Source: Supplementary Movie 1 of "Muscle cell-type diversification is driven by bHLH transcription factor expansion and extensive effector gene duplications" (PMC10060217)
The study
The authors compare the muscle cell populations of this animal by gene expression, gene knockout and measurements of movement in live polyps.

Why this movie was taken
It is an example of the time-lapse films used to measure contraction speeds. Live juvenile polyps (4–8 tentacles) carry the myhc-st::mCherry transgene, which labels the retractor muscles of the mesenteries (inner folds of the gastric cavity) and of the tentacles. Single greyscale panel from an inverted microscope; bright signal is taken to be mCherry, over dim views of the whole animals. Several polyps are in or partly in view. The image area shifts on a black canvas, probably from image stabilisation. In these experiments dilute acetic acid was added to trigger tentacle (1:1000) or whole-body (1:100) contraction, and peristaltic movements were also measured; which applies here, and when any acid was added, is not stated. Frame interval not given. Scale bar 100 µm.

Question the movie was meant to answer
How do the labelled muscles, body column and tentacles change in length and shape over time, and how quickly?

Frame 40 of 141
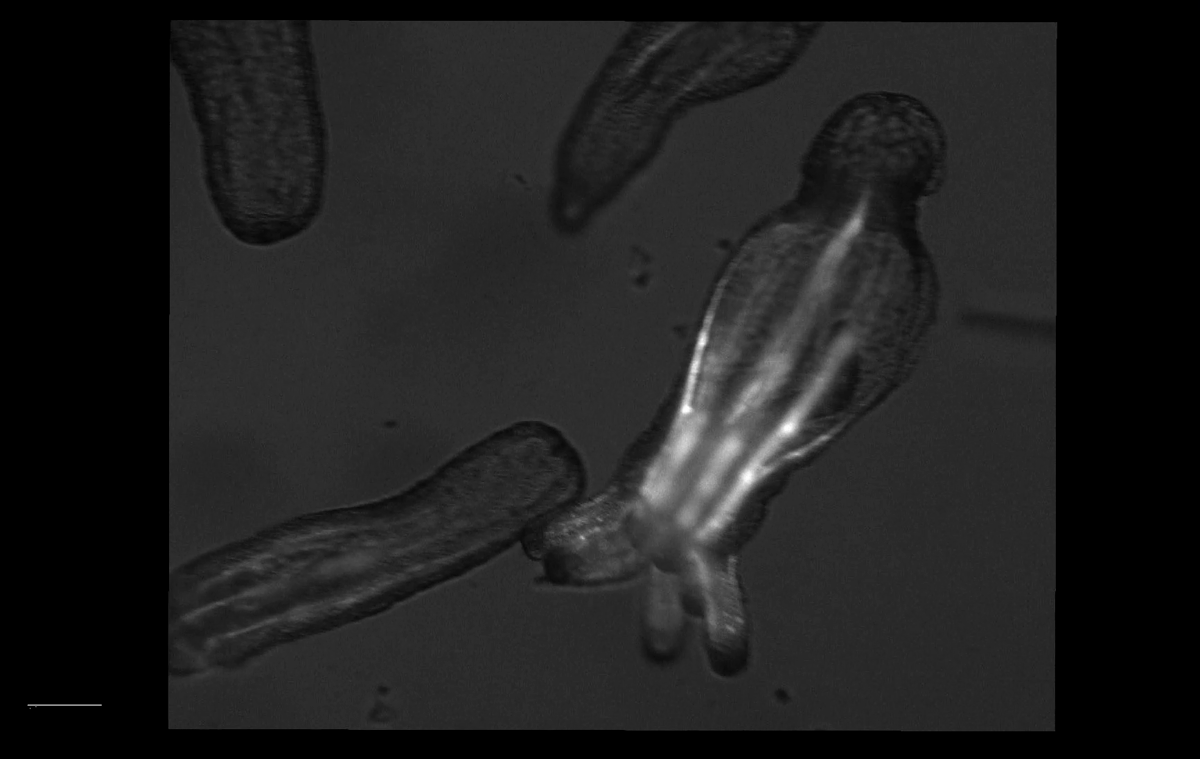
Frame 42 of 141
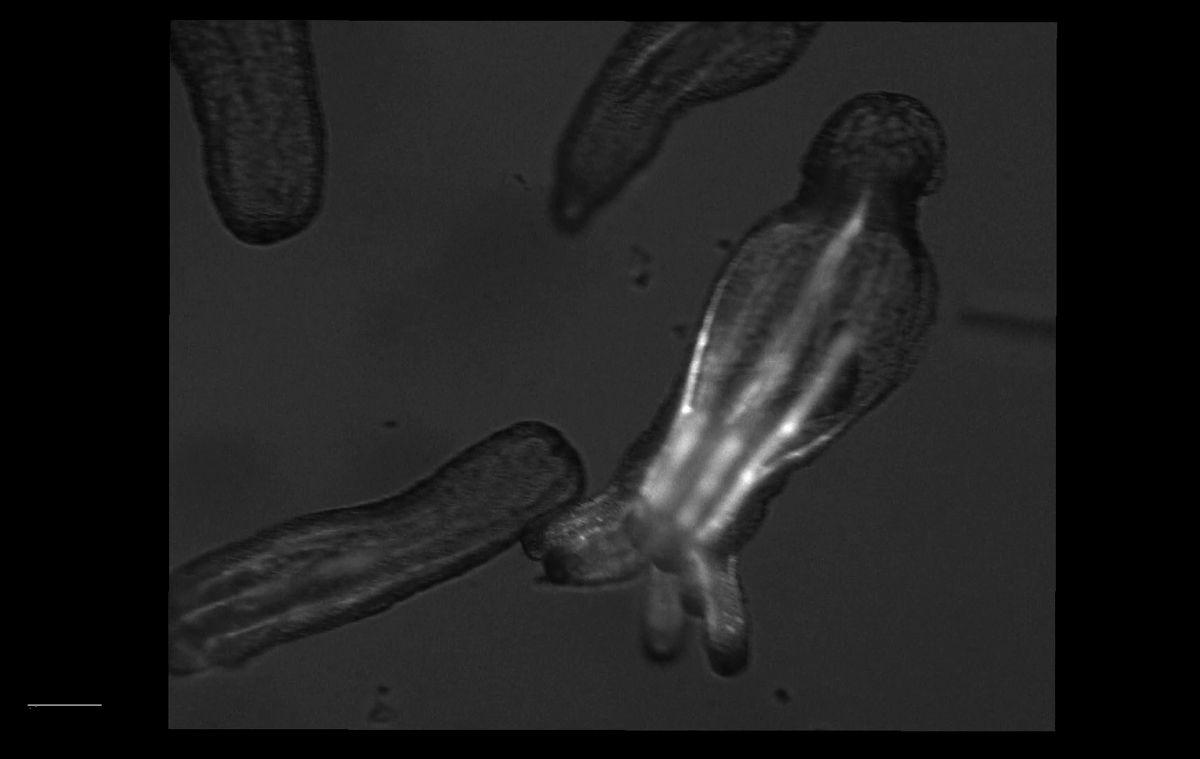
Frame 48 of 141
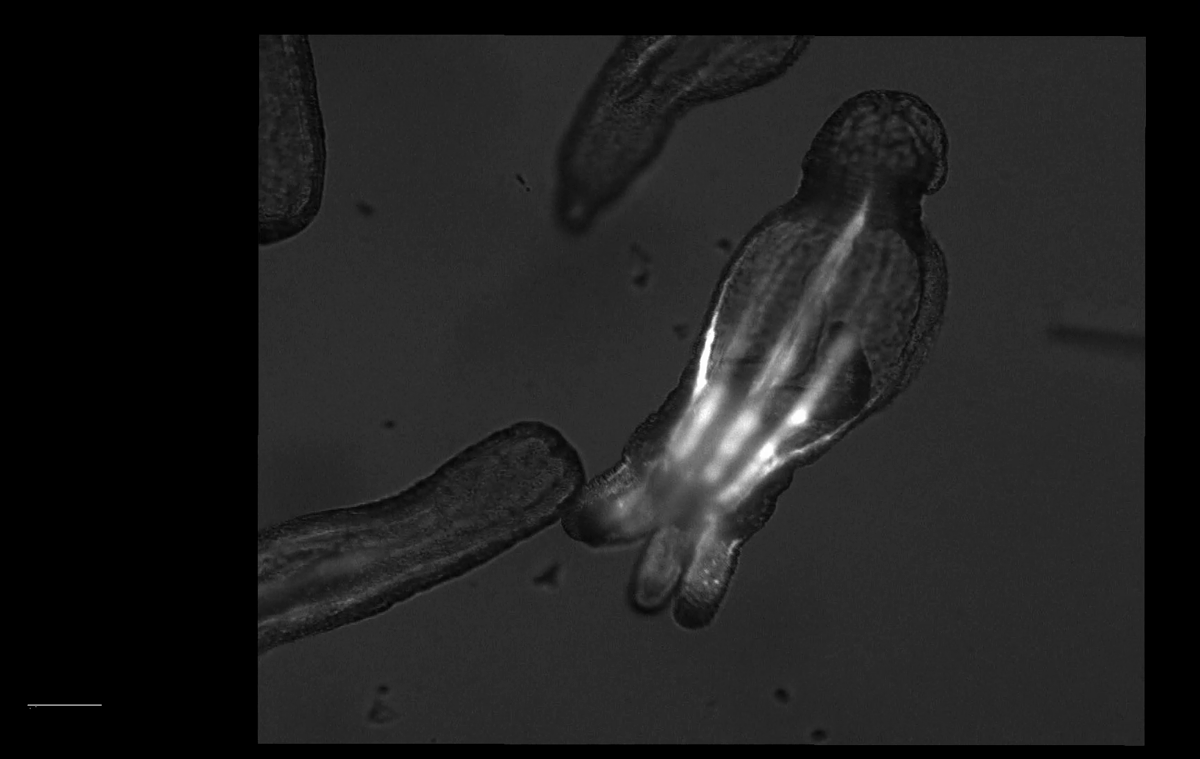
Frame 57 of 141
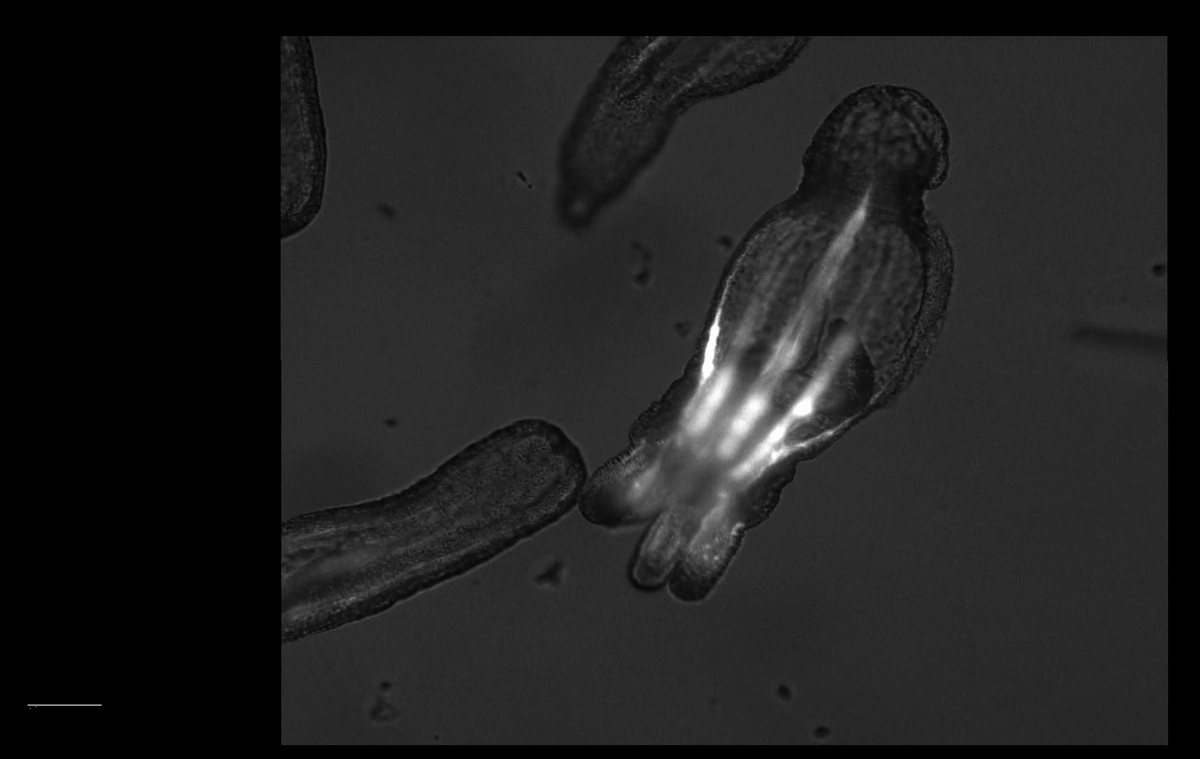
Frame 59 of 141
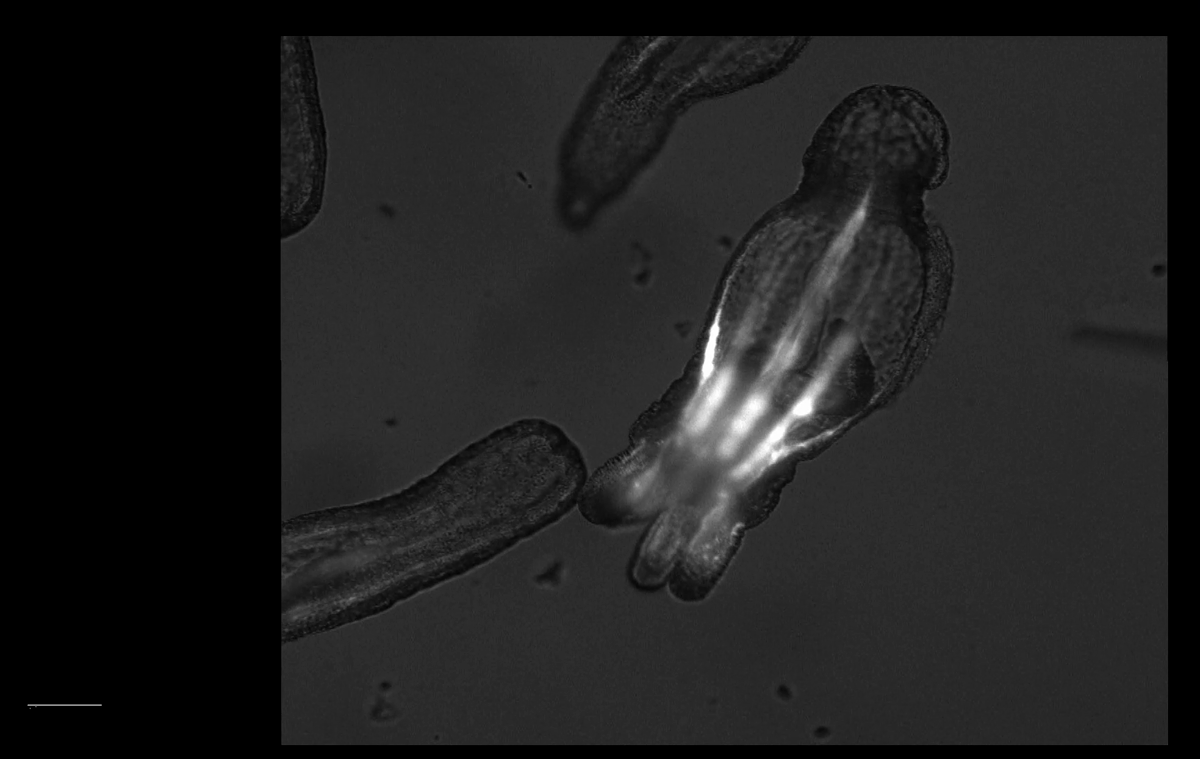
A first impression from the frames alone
A dark internal lobe fills during shortening, then its aboral face stays put while tissue on the mouth side keeps packing toward it. Seen: a dark contour already caps the blunt aboral end of one retractor at rest (frame 1). A dark wedge forms beside it by frames 36-40 and is a sharp-edged lobe by frame 48. After that its curved aboral margin barely moves, although the bright muscle on its mouth side keeps moving footward to about frame 95. Established: anemones can draw the pharynx and oral disc inward on withdrawal. Inference: the lobe could be pharynx, folded mesentery or infolded oral wall packed into a chamber with a fixed floor. The same level roughly separates the strongly shortened oral muscle from the little-shortened aboral muscle, so an internal anatomical boundary may limit the contraction. Sharper focus at frame 48 explains some of the crispness, but not the wedge in the blurred frames 36-44.

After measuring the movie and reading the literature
Inner fold bulges sideways as anemone shortens
As one small sea anemone contracted, a dark rounded bulge appeared beside one of its long muscles and soon stopped advancing near that muscle's tip; it is probably an inner fold buckling as the muscle shortens, because a similar bulge is visible in one other still pair in the same paper.

Identity and cause of the lobe cannot be tested here: there is no tissue marker, no depth and no second film. What follows rests on one lobe in one contraction of one polyp, plus one still pair.

The lobe is real. Between the blunt retractor and the flank, the tissue is as bright as the neighbouring column at frames 29-34, then falls to 0.88, 0.77 and 0.63 of it at frames 38, 43 and 47. Equal blurring of all frames leaves these values almost unchanged. Debris and foot stay within a few pixels during the contraction. The 141 frames hold only about 33 images, so the lobe forms over about four.

'Stays put' is partly right. From frame 38 to 47 the middle of the margin moved 24 px and the muscle band 21 px; afterwards 8 px and 67 px. The flank part creeps 13 px. At the upper part an edge was already present at rest at the same place, so stillness there is weak evidence. Neither of two neighbouring dark edges stops with the lobe. Its dark area stops growing by about frame 51, so 'keeps packing' describes the muscle, not the lobe.

The two moving edges lie at nearly one level along the body axis and travel with the muscle, as a pharynx rim might; the lobe is 30-50 px nearer the foot and stationary. This result went against my first reading, that all the dark edges were mesentery leaves. I now treat them as possibly two structures.

For the lobe, the best clue is Supplementary Fig. 7c. A straight dark leaf beside a flank retractor becomes, on contraction, a dark lobe with a convex sharp edge. A mesentery extends beyond its retractor (Fig. 1b). Inference: the muscle shortens, the attached leaf has excess length and bulges. In the film a dark strip on the other side of the retractor fades one image before the lobe appears, but focus and muscle brightness change too. I put mesentery at 60% and pharynx at 28%. Folded mesentery was one of the first reader's options; a chamber floor shared across the column is not supported, and whether any boundary limits contraction was not tested.

The paper pictures the shape but I found no mention of it. PMC4088927, the nearest paper outside it, gives the anatomy without live buckling in the passages read. What remains new is the timing in one animal: probably ordinary withdrawal mechanics.

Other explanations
Pharynx pushed aborally, about 28% for the lobe itself. For: left and middle edges lie within 3 px of one axial level in 7 of 7 images from frame 51 to 77 (9 px apart at frame 47) and move with the muscle, as a single rim would; pharynx and mesenteries are joined (established, PMC4088927). Against: the lobe itself is 30-50 px aboral of that level and stationary; the Fig. 7c lobe is continuous with a leaf along one retractor. The moving edges may be pharynx even if the lobe is not.

Infolded oral wall, about 5%. For: the oral wall wrinkles. Against: wrinkles and tentacles stay outside the outline; no connection from the mouth side seen.

Gut contents or fluid, about 3%. Against: sharp, stable convex edge between muscle tip and flank.

Focus or projection, about 2% as sole cause. Against: matched blur leaves the contrast. A fold turning into view is not excluded and fits the best explanation.

Shared chamber floor or boundary limiting contraction, about 5%, asked separately from tissue identity. For: the upper margin settles at a resting edge. Against: 0 of 2 neighbouring edges stop there, and the lower margin creeps 13 px. Whether a boundary limits the muscle is untested.

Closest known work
PMC10060217 (source, passages and figures opened) is nearest: Supplementary Fig. 7c pictures a similar lobe in a contracting polyp, without describing, timing or explaining it. Left as new: the timing in one film, i.e. movement with the muscle, then arrest of one margin while neighbouring edges continue.

PMC4088927 (passages opened), nearest outside the source: Nematostella muscle and mesentery anatomy; mesenteries run from body wall to pharynx. Same structures; no live buckling found in passages read.

PMC5322752 (passages opened): Exaiptasia contraction, oral disc withdrawal and pressure; concerns acontia.

PMC4691047 (passages opened): juvenile pharynx and mesentery anatomy in regeneration; folding at wounds, not withdrawal.

PMC13089338 (passages opened): Nematostella hydraulic pressure and pharyngeal compression; no lobes in passages read.

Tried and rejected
Focus blur as cause. Stage drift. A floor shared by all chambers. Filling after frame 51.

Failed or contrary measurements: automatic gradient tracking of the left edge and retractor cap was unstable; left band retracked by its minimum. The middle band track fails after frame 77 (jumps 80 to 91) and the left track jumps 62 to 51 at frame 111. The upper lobe line has a resting edge at the same place. The lower line locks on another edge before frame 47, and on the middle line the 1 px blur reads 36 at frame 38 where the 4 px blur reads 64. The retractor cap appears to drift about 15 px mouthward in the kymograph, noisy in a check. Brightness >100 fronts were dropped because brightness rises and partly saturates. The shared-level test supports the pharynx rival for the two moving edges. The strip-disappearance test is confounded by focus and brightness. The claim that strong oral and weak aboral shortening meet at the lobe was not measured with independent landmarks.

